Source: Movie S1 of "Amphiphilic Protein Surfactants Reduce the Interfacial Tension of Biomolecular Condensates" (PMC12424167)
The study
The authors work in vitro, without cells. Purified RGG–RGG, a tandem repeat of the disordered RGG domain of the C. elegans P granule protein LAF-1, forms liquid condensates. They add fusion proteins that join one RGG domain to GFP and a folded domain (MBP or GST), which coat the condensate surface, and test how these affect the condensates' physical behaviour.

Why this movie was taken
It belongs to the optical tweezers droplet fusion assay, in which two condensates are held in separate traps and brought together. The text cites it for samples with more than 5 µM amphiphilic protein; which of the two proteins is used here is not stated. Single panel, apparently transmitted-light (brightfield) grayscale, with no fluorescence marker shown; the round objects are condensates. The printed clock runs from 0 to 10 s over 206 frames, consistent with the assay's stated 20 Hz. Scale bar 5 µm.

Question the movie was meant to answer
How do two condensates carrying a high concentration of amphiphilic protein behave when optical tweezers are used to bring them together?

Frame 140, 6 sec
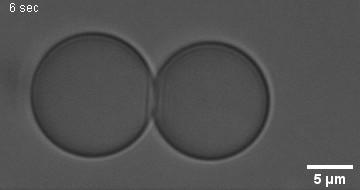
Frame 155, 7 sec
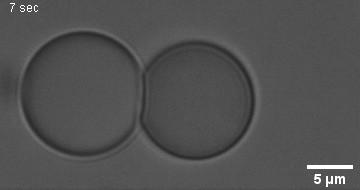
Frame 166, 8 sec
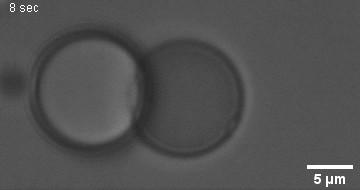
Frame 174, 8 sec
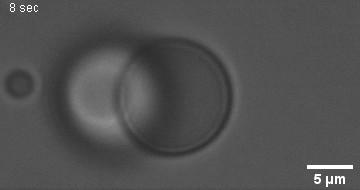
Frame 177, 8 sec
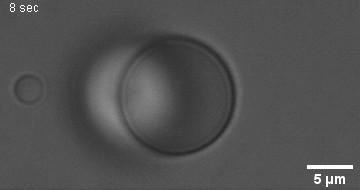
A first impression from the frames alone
The condensates flatten into a broad cornered facet under load without coalescing. Seen: after more than five seconds of resting as near circles, the pair is pushed and the contact becomes roughly 4-5 µm wide, with two facing rims, sharp corners and no neck, while both bodies are still well focused up to about frame 150. Established: bare RGG-RGG droplets fuse on contact, and load normally speeds film drainage and rupture. Inference: the barrier survives real compression, so it is more than a lag before touching. The absence of a facet during the rest suggests little adhesion. A crowded repulsive coat fits, but a lubricating water film could contribute, and there is no uncoated control here.

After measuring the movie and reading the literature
Coated protein droplets flatten when pushed, don't merge
In the one pair filmed, two protein droplets mixed with a surfactant-like protein were pushed together by laser tweezers, appeared to flatten along a contact about 4 µm wide for a little over half a second without visibly merging, and then slid one over the other.

This rests on one push of one droplet pair. There is no z-stack, no force record and no uncoated push, so the cause of the resistance and the load are untested.

Uncoated RGG-RGG condensates merge within 0.4 s, and even with 5 µM of the GST-based amphiphile they merge in 2 s (Fig 3A). The drops here come from a sample with 7.5 µM of that protein (SI caption). They rest together for about 5.5 s as two round bodies. The right drop is then driven 2.4 µm into the left one, displacing it 1.4 µm.

Is the straight, cornered contact real flattening, or two spheres overlapping in projection as one rides over the other, which is what the authors describe? Centre distance falls from about 13.3 to 12.4 µm by frame 148 with no change in fitted radii. Rigid spheres would need about 4.8 µm of vertical offset, yet both outlines keep nearly the same ring contrast until about frame 150. At frames 144-150 the contact rims are nearly straight (radius 14-47 µm against about 6.4 µm) and stay about 0.9 µm apart where undeformed outlines would cross. The facet is 4.0-4.4 µm wide with sharp corners and no neck. I judge flattening real at about frames 139-150 (80%), mixed with tilting to 159, and pure overlap after 160.

Several results weaken this. In the simulated optics that best match the outer rings, sliding spheres differ only moderately from flattened ones; a gapless contact can look bright in another setting; and the model gives a bright contact at rest where the movie is grey. Corner width reads about 3 µm even at rest. The right rim is still strongly curved at frames 140-142, and both rims bend towards the smaller drop, hinting at some tilt. The published tension would imply 230-295 pN, high for tweezers. I claim no film thickness or gap.

The paper already states that such drops could not be fused with tweezers and proposes the coat as a steric, electrostatic or viscoelastic barrier. It does not describe flattening. Whether the coat, undrained water or surface patches of GST-GFP-RGG stops fusion is not decided here. Lack of adhesion is suggested, not shown.

The nearest known result is coacervates with viscoelastic interfaces that deform without coalescing; stabilised oil droplets pressed under tweezers behave alike. What is new is one instance in a protein-surfactant condensate. Trap force plus fluorescence across doses including zero would test it.

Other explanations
1. Projection of two rigid spheres sliding vertically. Right for f160 onwards, and the authors' caption says the drops move vertically on top of each other. Disfavoured at f139-150 by unchanged ring contrast and rim position and curvature; simulation disfavours it strongly in most settings, moderately in the best-matching one. The high implied force and the rim curvature speak for some vertical offset. About 15% as the whole explanation; a small tilt (up to about 1-2 µm) is likely, above all from f151.

2. Undrained lubricating water film. Compatible with the bright band. A 5.5 s rest and about 1 s push without rupture, against fusion complete in 2 s at 5 µM, suggests drainage alone is not enough, but no uncoated push exists to test this. About 40% that it is part of the barrier; not exclusive of the coat.

3. Early, slow coalescence with an internal seam. tau would be about 0.07 s/µm x 12.8 µm = 0.9 s (Table S1), so only about one tau elapsed. Corners stay sharp and no neck widens. About 5%.

4. GST-GFP-RGG patches as the barrier. This protein phase-separates on the surface at 5 and 10 µM (Figs S6, S7). Cannot be excluded in brightfield. About 20% contributing.

5. Adhesion-driven facet. Disfavoured: no facet in 5.5 s of rest, growth follows the push. Weak adhesion cannot be excluded.

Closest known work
Nearest: PMC9372540 (passages opened). Coacervate droplets stabilised in deionised water are deformed by centrifugation or an AC field, and confocal shows them deformed but not coalesced, attributed to a viscoelastic interface. Same kind of behaviour; differs in material, in having no protein surfactant and in using no tweezers. It also has the many-droplet, two-colour evidence this movie lacks. What is left as new: one instance in a protein-surfactant-coated condensate under optical tweezers.

PMC12424167 (source, opened): same movie; reports failure to fuse and the coat as barrier, not the flattening.

PMC12922172 (review, passages opened): tweezers force curves on polymer-stabilised oil droplets pressed without coalescence. Same geometry, different liquid.

PMC8316449 (passages opened): simulated surfactant-client condensates in contact without coalescing; no load.

PMC8758715 (passages opened; commentary on Folkmann 2021): MEG-3 clusters stabilise PGL-3 condensates against coarsening; no compression in the passages read.

PMC12232295 (passages opened): interfacial alpha-synuclein retards coacervate coalescence; no compression in the passages read.

PMC8514506 (passages opened): tweezers mechanics and fusion times of other condensates; no coat.

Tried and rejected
Facet as pure projection for f139-150: disfavoured, not excluded, by ring focus, rim position and curvature, and simulation.

Measuring film thickness, or proving a gap, from the bright band: rejected. A gapless contact can also be bright in one optical setting, simulated rim spacing is too small at the best-matching setting, and the model fails at rest.

Corner-to-corner width as sole evidence: rejected, because it already reads about 3 µm at rest.

Checking from the final frames whether the stacked drops had fused: outer rings are defocused, no verdict.

First robustness simulation printed nothing and was replaced by a check.

